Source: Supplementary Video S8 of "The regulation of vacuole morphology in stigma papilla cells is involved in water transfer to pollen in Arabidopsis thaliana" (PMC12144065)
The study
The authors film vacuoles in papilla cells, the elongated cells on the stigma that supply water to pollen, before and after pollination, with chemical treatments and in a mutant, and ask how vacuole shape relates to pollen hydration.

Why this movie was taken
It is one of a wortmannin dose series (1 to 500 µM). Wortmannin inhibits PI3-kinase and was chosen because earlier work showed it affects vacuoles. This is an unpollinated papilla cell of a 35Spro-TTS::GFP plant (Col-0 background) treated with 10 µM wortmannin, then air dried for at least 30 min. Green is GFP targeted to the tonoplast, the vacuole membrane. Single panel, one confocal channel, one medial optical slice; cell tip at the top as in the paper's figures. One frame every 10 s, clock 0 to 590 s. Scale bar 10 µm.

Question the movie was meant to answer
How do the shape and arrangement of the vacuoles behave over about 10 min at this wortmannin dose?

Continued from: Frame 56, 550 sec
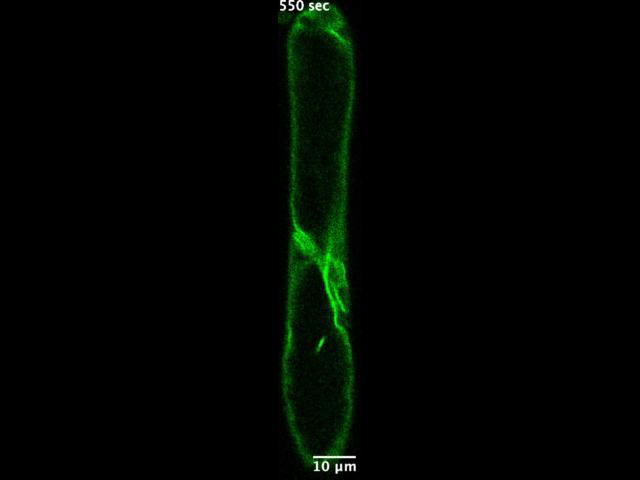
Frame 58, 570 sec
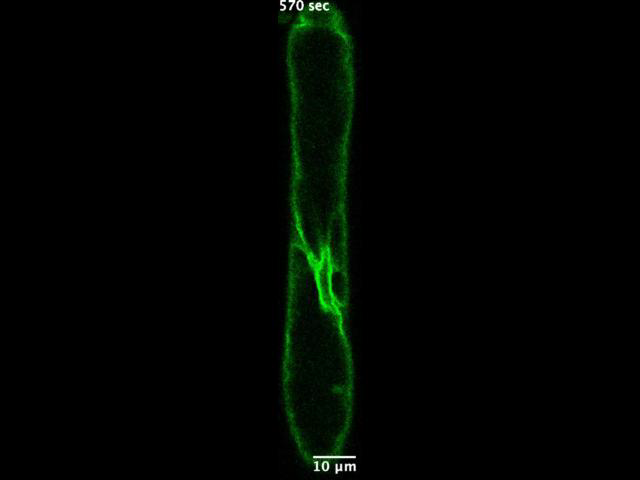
Cytoplasm appears to be refilling the mid-cell bridge, and the lower lumen is again bounded by membrane from flank to flank. At 560 s the layered root thins to a sharp oblique line ending in a spot about 1 µm across, perhaps a small bulb or a strand seen end-on. By 570 s that line runs into two thick, nearly parallel membranes about 3 µm apart, joined at their baseward end, with a dim interior brighter than the main lumen. This fits cytoplasm between two tonoplast faces, though a folded sheet turning in the slice could look similar. A seal outside this plane remains unproven.

Beside the opposite flank, an arc encloses a dark pocket by 560 s, which shortens but persists at 570 s. It is probably a small vacuole or a lobe of the main one.

At the tip, label persists beyond a rounded end of the upper lumen, so cytoplasm is probably collecting there rather than a sheet briefly crossing the slice; the apical fold flattens into its flank. In the lower lumen the rod disappears and a faint tuft appears at the flank, possibly the same fold relocated.

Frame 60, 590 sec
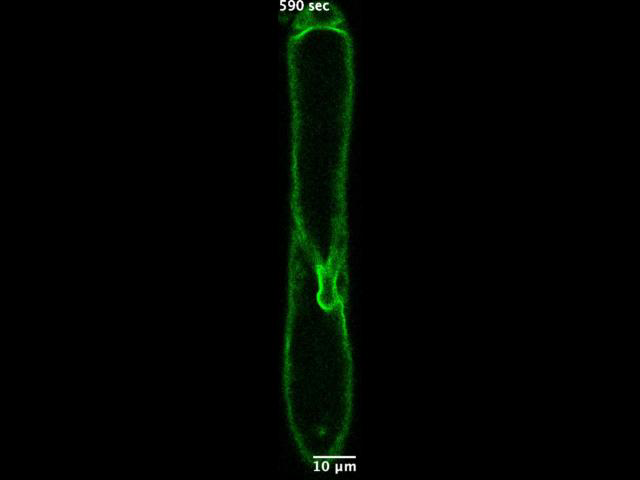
The cytoplasm at the cell tip gains a sharp border while the mid-cell bridge is remodelled again. Label has lain tipward of the upper lumen since 550 s; tonoplast arcs at both shoulders at 580 s become one intense arch from flank to flank by 590 s. This favours a cytoplasmic cap over a grazed sheet.

At mid-cell, the two parallel membranes draw slightly closer, then bow into a rounded, baseward bulge about 4 µm wide, probably as cytoplasm refills it; an extension of the upper vacuole is also possible. The sharp oblique line blurs into a sloping sheet, so a seal remains unproven. The dark side pocket persists, narrower. The basal tuft moves 6 to 7 µm baseward by 580 s, then about 5 µm baseward and inward, at a streaming-like speed.

Over ten minutes, large lumens are repeatedly bridged and reopened without widespread fragmentation, while the cell outline narrows slowly from about 17 to 15 µm. Untreated and mock-treated papillae in the same study fold and bridge their vacuoles at least as quickly, so this mobility need not come from 10 µM wortmannin.

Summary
A papilla cell holds much of its water in its vacuole, and cytoplasm streaming along the wall and through strands can push the tonoplast into sheets, folds and bulbs. At 0 s this unpollinated cell shows one undivided lumen with a few membrane bodies near its base; at 20 s two of them appear as one arched fold. From about 90 s the tonoplast folds inward. A hollow membrane body moves tipward at 160-180 s. A ring, probably the same structure, settles beside a flank by 230 s, shows an open mouth toward that flank at 330 and 380 s, and flattens away by 400 s, as an attached bulb would. A mid-cell cytoplasmic bridge appears at 190-240 s, breaks by 260 s and returns faintly from 290 s. A membrane closes across the tip lumen by 450 s and is gone at 460 s. From 490 s the mid-cell bridge thickens, splays (510 s), tightens (540 s) and reopens, ending between two large lumens, while probable cytoplasm caps the tip from 550 s. Actomyosin streaming is the likely driver, but was not tested.

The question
The movie answers largely. At 10 µM wortmannin, large vacuolar lumens persist for ten minutes while their tonoplast remodels within 10 s steps, from one simple lumen to a complex mid-cell bridge. It neither fragments into many small vacuoles nor settles into one static vacuole. The study's untreated and mock-treated papillae also fold, bridge and reopen, changing at least as much between frames, and the 1 and 33 µM cells are similarly mobile. The 500 µM cell changes much less and gathers small membrane bodies without such bridges. So this movie gives no sign that 10 µM wortmannin arrests vacuole movement. Each condition is one filmed cell, quiet and busy phases alternate even in the mock cell, and one optical slice cannot show whether bridged lumens are sealed, so a subtler effect on vacuole number, fusion or fission remains open.

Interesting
The cell outline narrows by about 13% (17.1 to 14.9 µm) as folding becomes more complex, while material outside the tip stays fixed. Water loss after air drying could leave the tonoplast slack; in tobacco cells osmotic stress folds it extensively while the vacuole stays one compartment [PMC1190192]. A slow change in focus or cell tilt could also narrow the outline, and the mock cell folds without narrowing. The link is a guess; z-stacks under humid and dry conditions would test it.

The bridge repeatedly forms at mid-cell. It may be anchored there, perhaps by the nucleus or stable actin cables. Recurrence is fairly clear, but the anchor is a guess. Nuclear and actin markers, with brief latrunculin treatment, would test it.

The tip septum disappears between 450 and 460 s. This could be tonoplast fusion reopening a compartment, or a sheet leaving the plane; I cannot choose. Fast z-stacks, or bleaching a lumenal dye on one side and watching for exchange, would separate them.

Probable cytoplasm stays at the apex from 550 to 590 s without pollen. Spontaneous filling of the tip could alter how close the vacuole lies to a landing grain. I am moderately sure of the accumulation, because its border becomes sharp and has label beyond it, but its function is speculative. A cytosolic marker with longer imaging of untreated, treated and pollinated cells would test recurrence and any link to hydration.

